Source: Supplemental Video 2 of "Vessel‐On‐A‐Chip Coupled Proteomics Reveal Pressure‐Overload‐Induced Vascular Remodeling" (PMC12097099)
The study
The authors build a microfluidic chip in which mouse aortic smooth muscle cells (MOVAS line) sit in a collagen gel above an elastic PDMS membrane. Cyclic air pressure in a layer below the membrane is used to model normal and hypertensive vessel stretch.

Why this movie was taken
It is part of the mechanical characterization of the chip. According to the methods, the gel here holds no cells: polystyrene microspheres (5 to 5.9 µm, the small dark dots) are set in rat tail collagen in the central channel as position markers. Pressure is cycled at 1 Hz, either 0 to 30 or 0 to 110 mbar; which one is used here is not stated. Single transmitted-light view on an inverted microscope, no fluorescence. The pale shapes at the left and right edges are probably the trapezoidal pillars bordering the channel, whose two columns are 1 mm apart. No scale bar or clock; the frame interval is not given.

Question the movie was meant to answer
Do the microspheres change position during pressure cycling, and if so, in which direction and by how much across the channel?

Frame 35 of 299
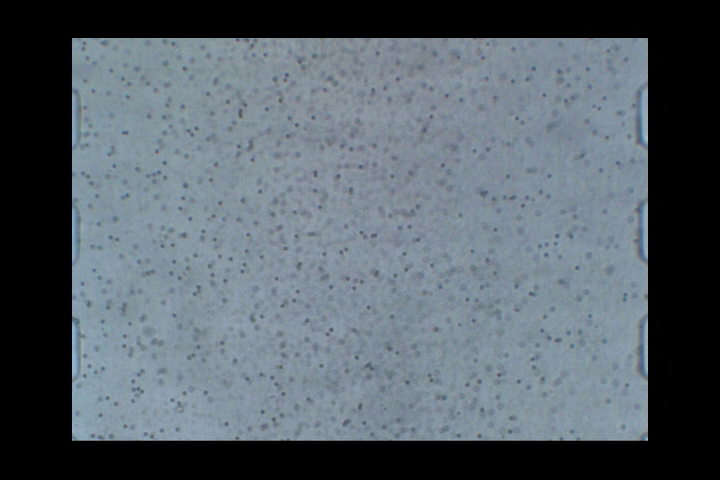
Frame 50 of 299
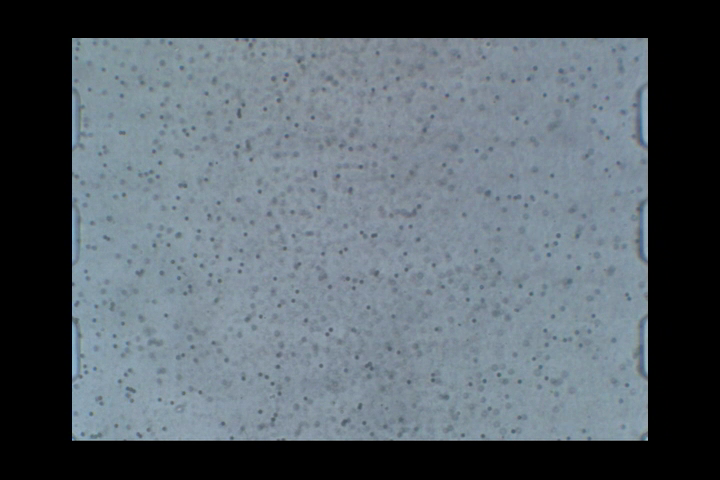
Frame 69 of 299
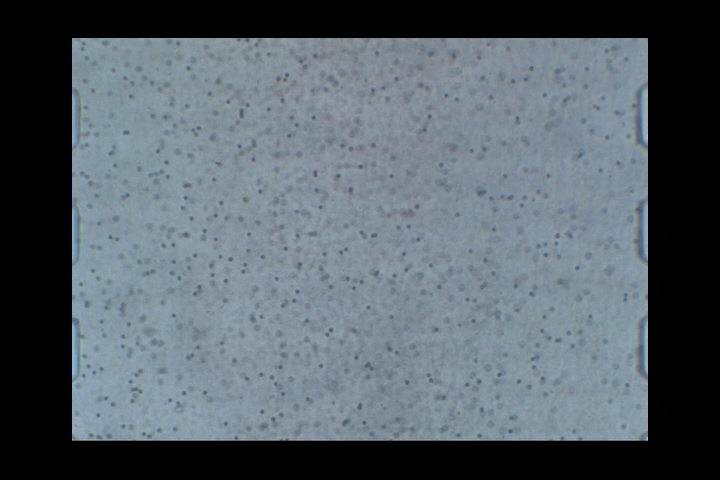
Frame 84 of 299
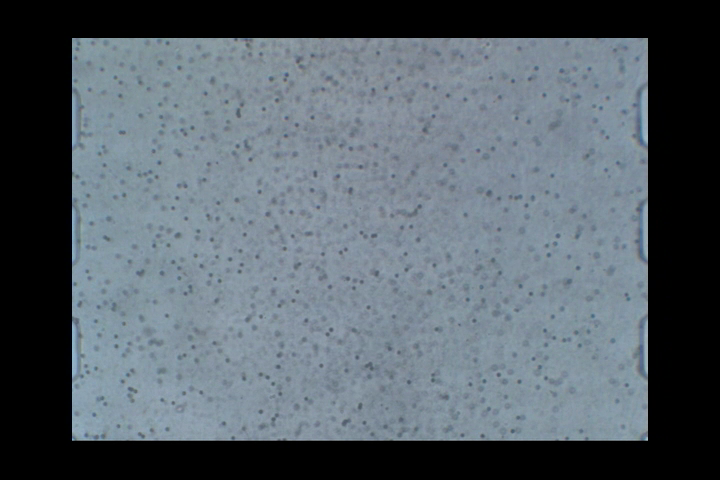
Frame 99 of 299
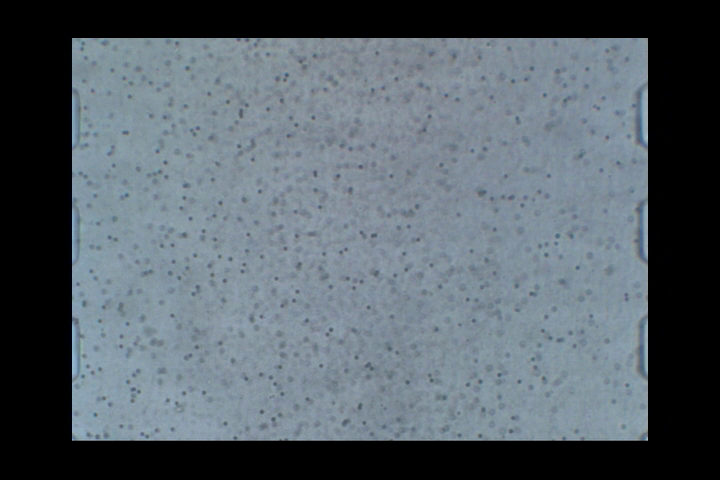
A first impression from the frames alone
The crosswise displacement field is a mirror-symmetric gradient: near zero at the midline, steep in the middle, flat in the flanks. Seen (notes, 1 mm pillar spacing assumed): the fastest beads move about 0 µm at the midline, about 10 µm at 125 µm from it, and 21 to 23 µm at 275 to 425 µm, toward the midline and then back, with only about 1 µm along the channel. Inference: if this is real gel movement, the beads that travel furthest lie where crosswise strain is lowest, while the still midline is the centre of the most strained zone. Ranking positions by bead travel would then give the wrong strain map for embedded smooth muscle cells. A bowed membrane acting as a cylindrical lens could produce a similar pattern, so the field is certain and its mechanical meaning is not.

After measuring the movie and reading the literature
Beads that move most are not stretched most
In a gel over a pulsing membrane, the fastest markers hardly move at the channel centre, move more and more out to about 250 micrometres and then level off, so the apparent crosswise stretch is largest in the middle, although light bending by the membrane could still contribute.

A pulsing membrane under a collagen gel is meant to stretch smooth muscle cells. Marker beads show how the motion is spread across the channel. The first reader saw travel that is zero at the midline, steep in the middle and flat in the flanks, and inferred that the beads that move most are not in the most stretched gel.

What could not be tested comes first. There is no side view, no bead depth and no pressure trace, so real gel motion cannot be fully separated from bending of light by the curved membrane. A hump-shaped curve of the kind a bent surface would give fits best in both movies when its width is free. I put real squeezing at about 60% and optics as the main cause at about 30%.

The observation itself holds. The picture is renewed every five frames, so I folded the repeating cycle into one dense cycle and measured 481 strong beads. The fastest move 3.5 um near the midline, 12 um at 125 um and 21-23 um from 275 to 425 um. The central slope is about 8% on both sides (277 beads). Between 250 and 375 um the pooled slope is 2.6%, with an interval of 0.2 to 5.6% (128 beads); each side alone is too sparse to fix it. Travel seems to fall at the walls, but no interval excludes zero. A straight line fits clearly worse. The one other movie, with cells, shows the same rise and levelling in four of four cycle pairs at about half the size; only its right side falls clearly at the wall.

This is the envelope of the fastest beads. Only 342 of 481 move more than 2 um, and close neighbours differ nearly as much as random pairs. Depth is the natural cause, but blur and colour did not show it. So the reader is right that travel is a poor guide to strain, while 'flanks are least strained' is not established: compression and shear across depth were not measured.

The simplest mechanical account is that a membrane held at the pillars rises most in the middle and pushes gel sideways, so travel adds up and then levels. It beats a line in both movies, but does not by itself explain a fall near the wall, and the pillar-gap test was inconclusive.

The source paper gives an average of travel divided by distance from the centre, with wide spread, and says vertical motion was not measured. Figures 1, S1 and S20 contain no profile. Uneven strain over domed membranes is known in flat cultures. What remains is a useful caution for this gel design, not new biology.

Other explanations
1) Optical shift by the bowed membrane, as main cause about 30%. For: a slope-like curve with free width fits best in both movies, so shape cannot separate it from gel motion; brightness changes by about +0.5% mid-field and -0.4% at the sides; image shift could also vary with bead depth. Against: with the half-width fixed at 500 um the slope curve is worse than a line in Video 2 (1.136 vs 1.079) although better than a line in Video 1 (2.16 vs 2.53 um); my estimate of 0.25 x slope x depth gives about 4 um for a 50 um bulge and up to 13 um for 100 um, below 23 um; an upward dome should shift images inward, opposite to the drawn motion (both inference; bulge height and pressure phase unknown).
2) Tracking artefact or static spots, about 5%: weak spots cut by contrast; block matching gave the same curve. Some remaining still spots may be beads fixed to a surface.
3) Whole-field drift, under 2%: opposite signs on the two sides; right pillar within 0.3 px, left -0.8 to 0.4 px but poorly matched.
4) Uniform stretch to the pillars, about 3%: line disfavoured in both movies.

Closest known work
Nearest opened: PMC13360101, pneumatically domed membrane with spatially heterogeneous, radially symmetric strain maps under cardiomyocytes; same cause of uneven strain, but a 2D cell sheet, round membrane, negligible lateral motion. PMC13208784 (opened): clamped PDMS membrane with aortic smooth muscle cells, modelled strain 9.9-17.9%, highest near walls; surface strain, opposite location. PMC13024678 (opened): bead velocimetry shows stress rising along the stretch axis; 2D. PMC11468947, PMC6481729 (opened): gel between posts under pressure, about 10% strain as one value in passages read. PMC8019357 (opened): modelled displacement fields of a stretched microvessel. PMC12097099 (source, opened): average only. Left as new: the measured levelling-off of in-gel travel across this post-bounded chip, and that the paper's ratio hides it.

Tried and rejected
Template tracking drifted (225 of 949 closed within 1.5 px). Whole-strip correlation on the right flank locked on still beads. Colour and blur as a depth cue: weak. Pillar face versus gap: inconclusive. Timing as a test of gel lag: peak bins differ by under 2 of 50 between zones, and no clear relation to travel fraction (rho 0.10, p 0.10), so it separates nothing. Video 1 pairs averaged without sign alignment cancelled, redone in a check. Rim compression claimed in my first draft: withdrawn, since per-side intervals include zero in Video 2 and only the right side falls clearly in Video 1.

